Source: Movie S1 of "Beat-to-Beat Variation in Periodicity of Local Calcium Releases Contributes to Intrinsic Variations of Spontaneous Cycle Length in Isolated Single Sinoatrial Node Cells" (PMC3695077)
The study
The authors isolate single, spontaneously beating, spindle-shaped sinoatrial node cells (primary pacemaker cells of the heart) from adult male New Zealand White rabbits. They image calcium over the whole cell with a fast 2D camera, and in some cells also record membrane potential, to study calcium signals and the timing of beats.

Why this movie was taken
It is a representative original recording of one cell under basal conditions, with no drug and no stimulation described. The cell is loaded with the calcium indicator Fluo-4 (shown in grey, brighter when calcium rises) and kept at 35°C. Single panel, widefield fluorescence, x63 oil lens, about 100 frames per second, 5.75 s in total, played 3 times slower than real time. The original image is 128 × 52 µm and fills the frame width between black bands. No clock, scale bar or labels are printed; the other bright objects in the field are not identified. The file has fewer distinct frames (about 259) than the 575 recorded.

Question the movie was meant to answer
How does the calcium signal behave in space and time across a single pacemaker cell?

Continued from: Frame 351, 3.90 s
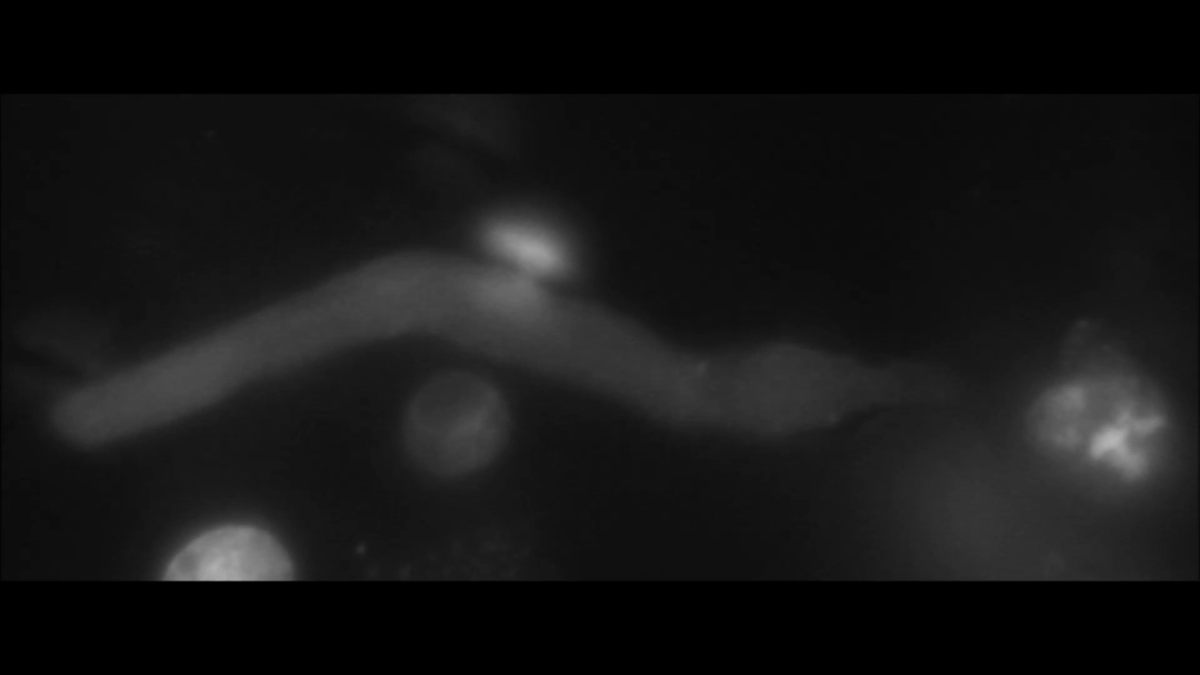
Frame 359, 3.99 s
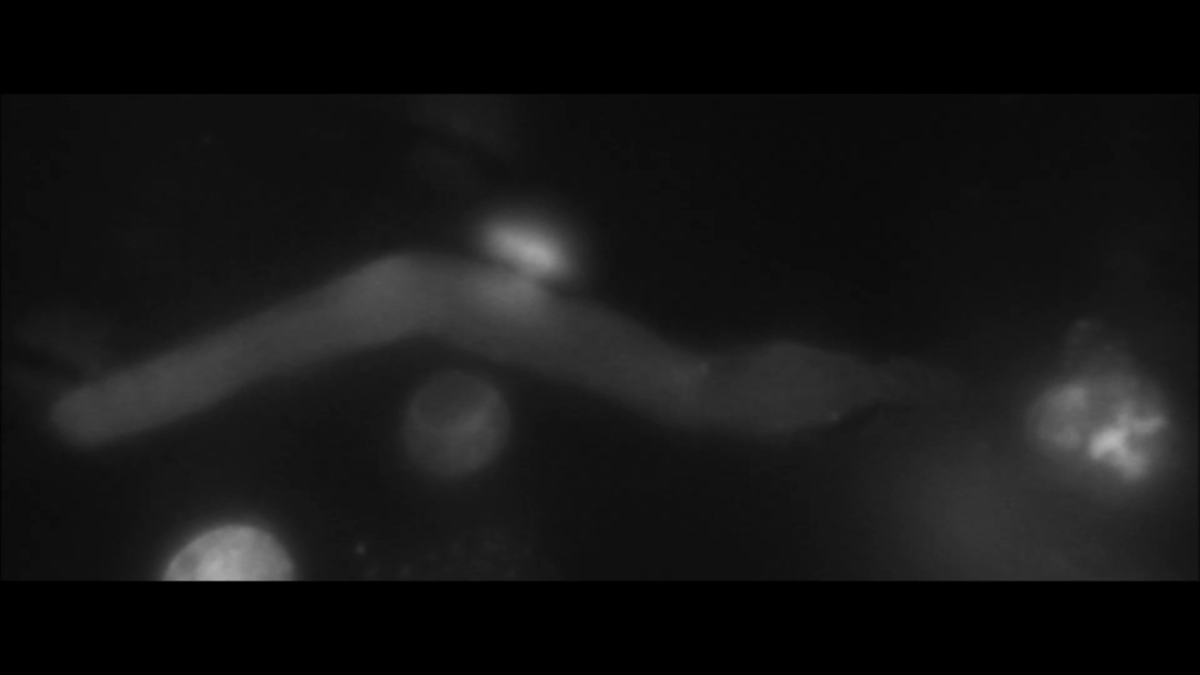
The pacemaker cell reaches its diastolic low and then starts local release again in the inner arm, before the bend. Fluo-4 drifts down slowly until about 3.95 s, as clearance slows at low calcium. By 3.97-3.98 s the inner arm brightens, and by 3.99 s a stretch of roughly 10 µm stands out, while the bend, presumed nucleus and swelling stay low.

This onset comes about 0.21 s after the last one at 3.76 s, sooner than the usual 0.25-0.27 s. With most of the cell still quiet, spontaneous ryanodine-receptor release is likely, although uneven release at the start of an action potential remains possible.

The patch moves rather than simply brightening. Its edge facing the bend advances about 3 µm in 22 ms, roughly 0.15 mm/s, while the side toward the tip does not spread, so it looks like a small, weak calcium wave travelling toward the bend. It gains little strength as it goes, which would fit release this early meeting units that have not fully recovered, though their recovery cannot be seen here.

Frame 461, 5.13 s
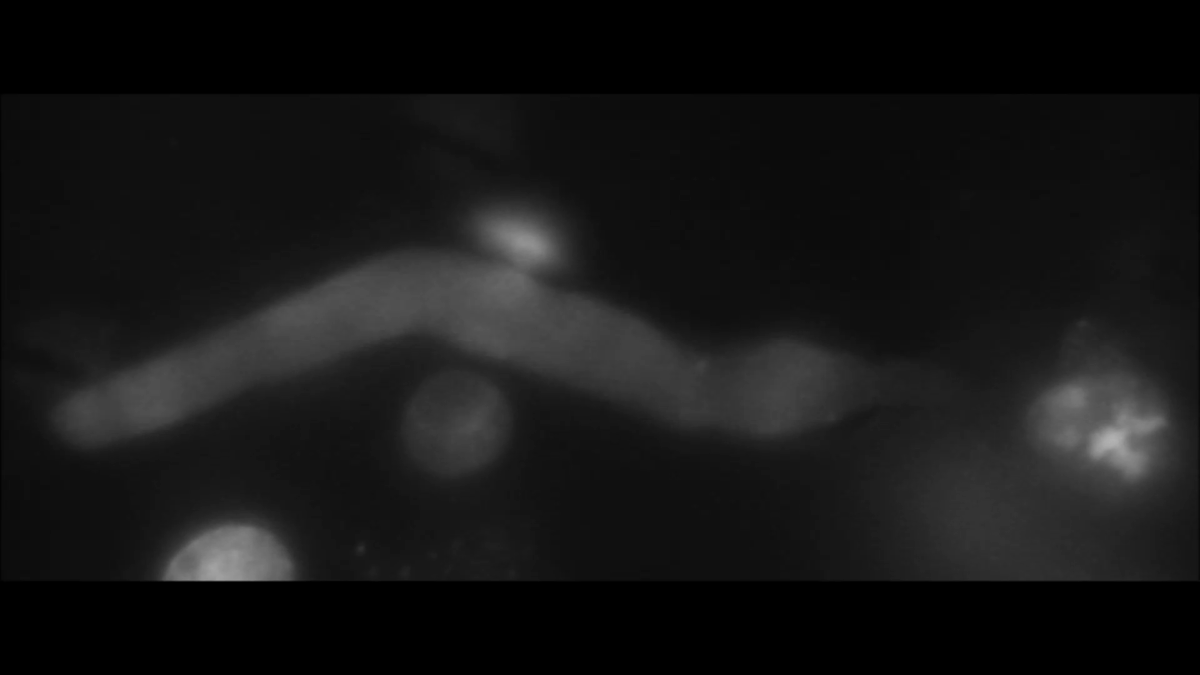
The pacemaker cell fires four more transients, near 4.04, 4.34, 4.60 and 4.86 s, and is recruiting a fifth by 5.13 s. The small arm wave seen at 3.99 s fades before most of the cell rises from other sites. A long interval, 0.30 s, then ends with an inner-arm release from 4.28 s that grows for some 50 ms before a large whole-cell transient. At 4.56 s the inner arm and the swelling release separately. The 4.86 s transient is also large, but its local lead is only about 20 ms, so spontaneous and triggered release cannot be told apart there. By 4.89 s the whole cell is bright, and the outer arm clears last, before a similar low near 5.03-5.06 s.

The next release begins at 5.07-5.08 s at the narrowing and moves through the swelling toward the tapered end, about 10 µm in 50 ms or roughly 0.2 mm/s, like a calcium wave. At 5.09-5.10 s a patch about 5 µm wide brightens on the inner side of the bend, so early release can involve just part of the cell's width. By 5.13 s the arm and the stretch beyond the bend rise in several patches, probably as an action potential recruits them.

The presumed nucleus now adds less than half the extra light it did at first, while the cytosol beside it keeps its low. Out-of-focus light from the blurred body, which has drifted away, is a better reading than nuclear calcium.

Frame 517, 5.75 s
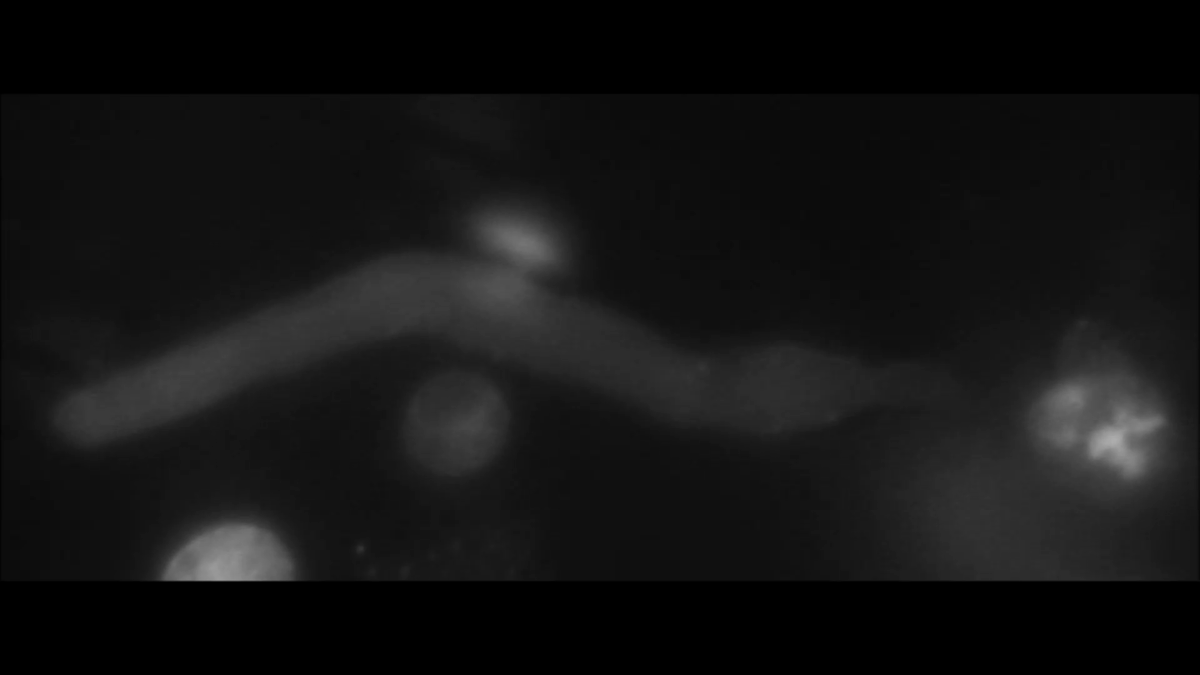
The pacemaker cell ends the recording with two short cycles: whole-cell rises near 5.35 and 5.58 s follow intervals of about 0.22 and 0.23 s, the shortest here. Before the first, the bend and the narrowing release together from about 5.32 s, and their patches spread until the arm joins by 5.35 s. The transients are modest, as less time for store refilling or receptor recovery would predict.

Fluo-4 is again near its low at 5.48-5.52 s. A faint patch shows at the narrowing by 5.53 s, then the inner side of the bend and a patch beside the presumed nucleus brighten by 5.55 s, and the swelling by 5.56 s. Release now starts at several sites while the arm is still quiet. At 5.58 s the inner and outer arm are both bright with a dimmer gap of several micrometres between them. By 5.62 s that gap lies within the arm's brightest stretch. Two calcium waves could close it in 33 ms, so convergence is plausible, although late local release would look the same.

Calcium then falls fast to 5.65 s and slowly to 5.75 s, and the tapered end is extended again, consistent with relaxation. Across beats, whole-cell transients recur with intervals that vary, and local release varies in site and timing. Whether it drives the beat needs voltage.

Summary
This isolated sinoatrial cell beats by itself. In other work, membrane currents and sodium-calcium exchange, fed by local ryanodine-receptor release, bring the membrane to threshold; L-type channels then trigger release throughout the cell. SERCA and the exchanger clear the calcium.

Fluo-4 shows 21 whole-cell transients, from 0.24 s to 5.58 s, on average 0.27 s apart but ranging from 0.22 to 0.32 s. From the fourth transient to the sixteenth, every third one follows a long interval of 0.30-0.32 s (1.08, 1.89, 2.71, 3.53, 4.34 s) and is larger. Each fall is fast, then slow, and the lows stay similar. The outer arm often clears last, and the swelling often lags.

The swelling and bend move about 2 µm with each strong calcium rise while neighbouring bodies stay still, consistent with contraction. The clumped body swings about every 0.38 s with roughly halving swings after 1.3 s and is almost still by about 2.5 s while this cell keeps beating. It looks like a loose body settling in the fluid, not an attached one. The mid-cell oval loses most of its extra light as the blurred body drifts away, so it is probably not a clear view of the nucleus.

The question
The movie answers this well for calcium. Whole-cell transients recur, but nearly every one is preceded by release in one or more patches, typically about 50 ms ahead of the half-rise (20-70 ms). The sites recur at the inner arm, the bend, the stretch beyond it, and the narrowing and swelling; which leads changes from beat to beat. Many patches spread at 0.2-0.3 mm/s, then tens of micrometres rise together within 10-20 ms, probably from an action potential. The clearest cases are 0.71-0.78, 1.01-1.09, 1.28-1.36, 1.85-1.92 and 3.49-3.54 s. At 0.40-0.43 s a release at the narrowing and swelling dies out without a beat. Such patches, fading or fusing into the transient, are described in rabbit sinoatrial cells imaged the same way [PMC5500000]. Without voltage, this movie cannot show that local release sets beat timing. In the paper's other movie, of a different cell with voltage, whole-cell calcium usually begins to rise some 30 ms before the middle of the action potential upstroke.

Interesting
1. Local release timing goes with beat timing. The delay from one whole-cell rise to the next local onset ranges from about 0.19 to 0.28 s and is longest before the long intervals. This agrees with the coupling between local release period and cycle length reported for these cells [PMC5612473], but part of the link is built in, because onset always precedes the beat. Voltage recording before and after ryanodine or funny-current block would test direction.

2. The long interval on every third beat is unlikely to be chance order, though one cell is thin evidence. A store that refills over several beats, or receptors that recover slowly, could cause it; a larger transient after a longer pause fits either. Imaging store calcium alongside cytosolic calcium would help.

3. The swelling led the 0.20 s upstroke, released alone at 0.40 s, was weak in the beat at 0.53 s, then rejoined at 0.80 s. Its near part led again at 1.28 s, and the swelling was weak in that beat too. Local refractoriness after an early release is a simple explanation; I am fairly sure of the pattern, less so of the cause. Paired calcium uncaging in one region would measure recovery directly.

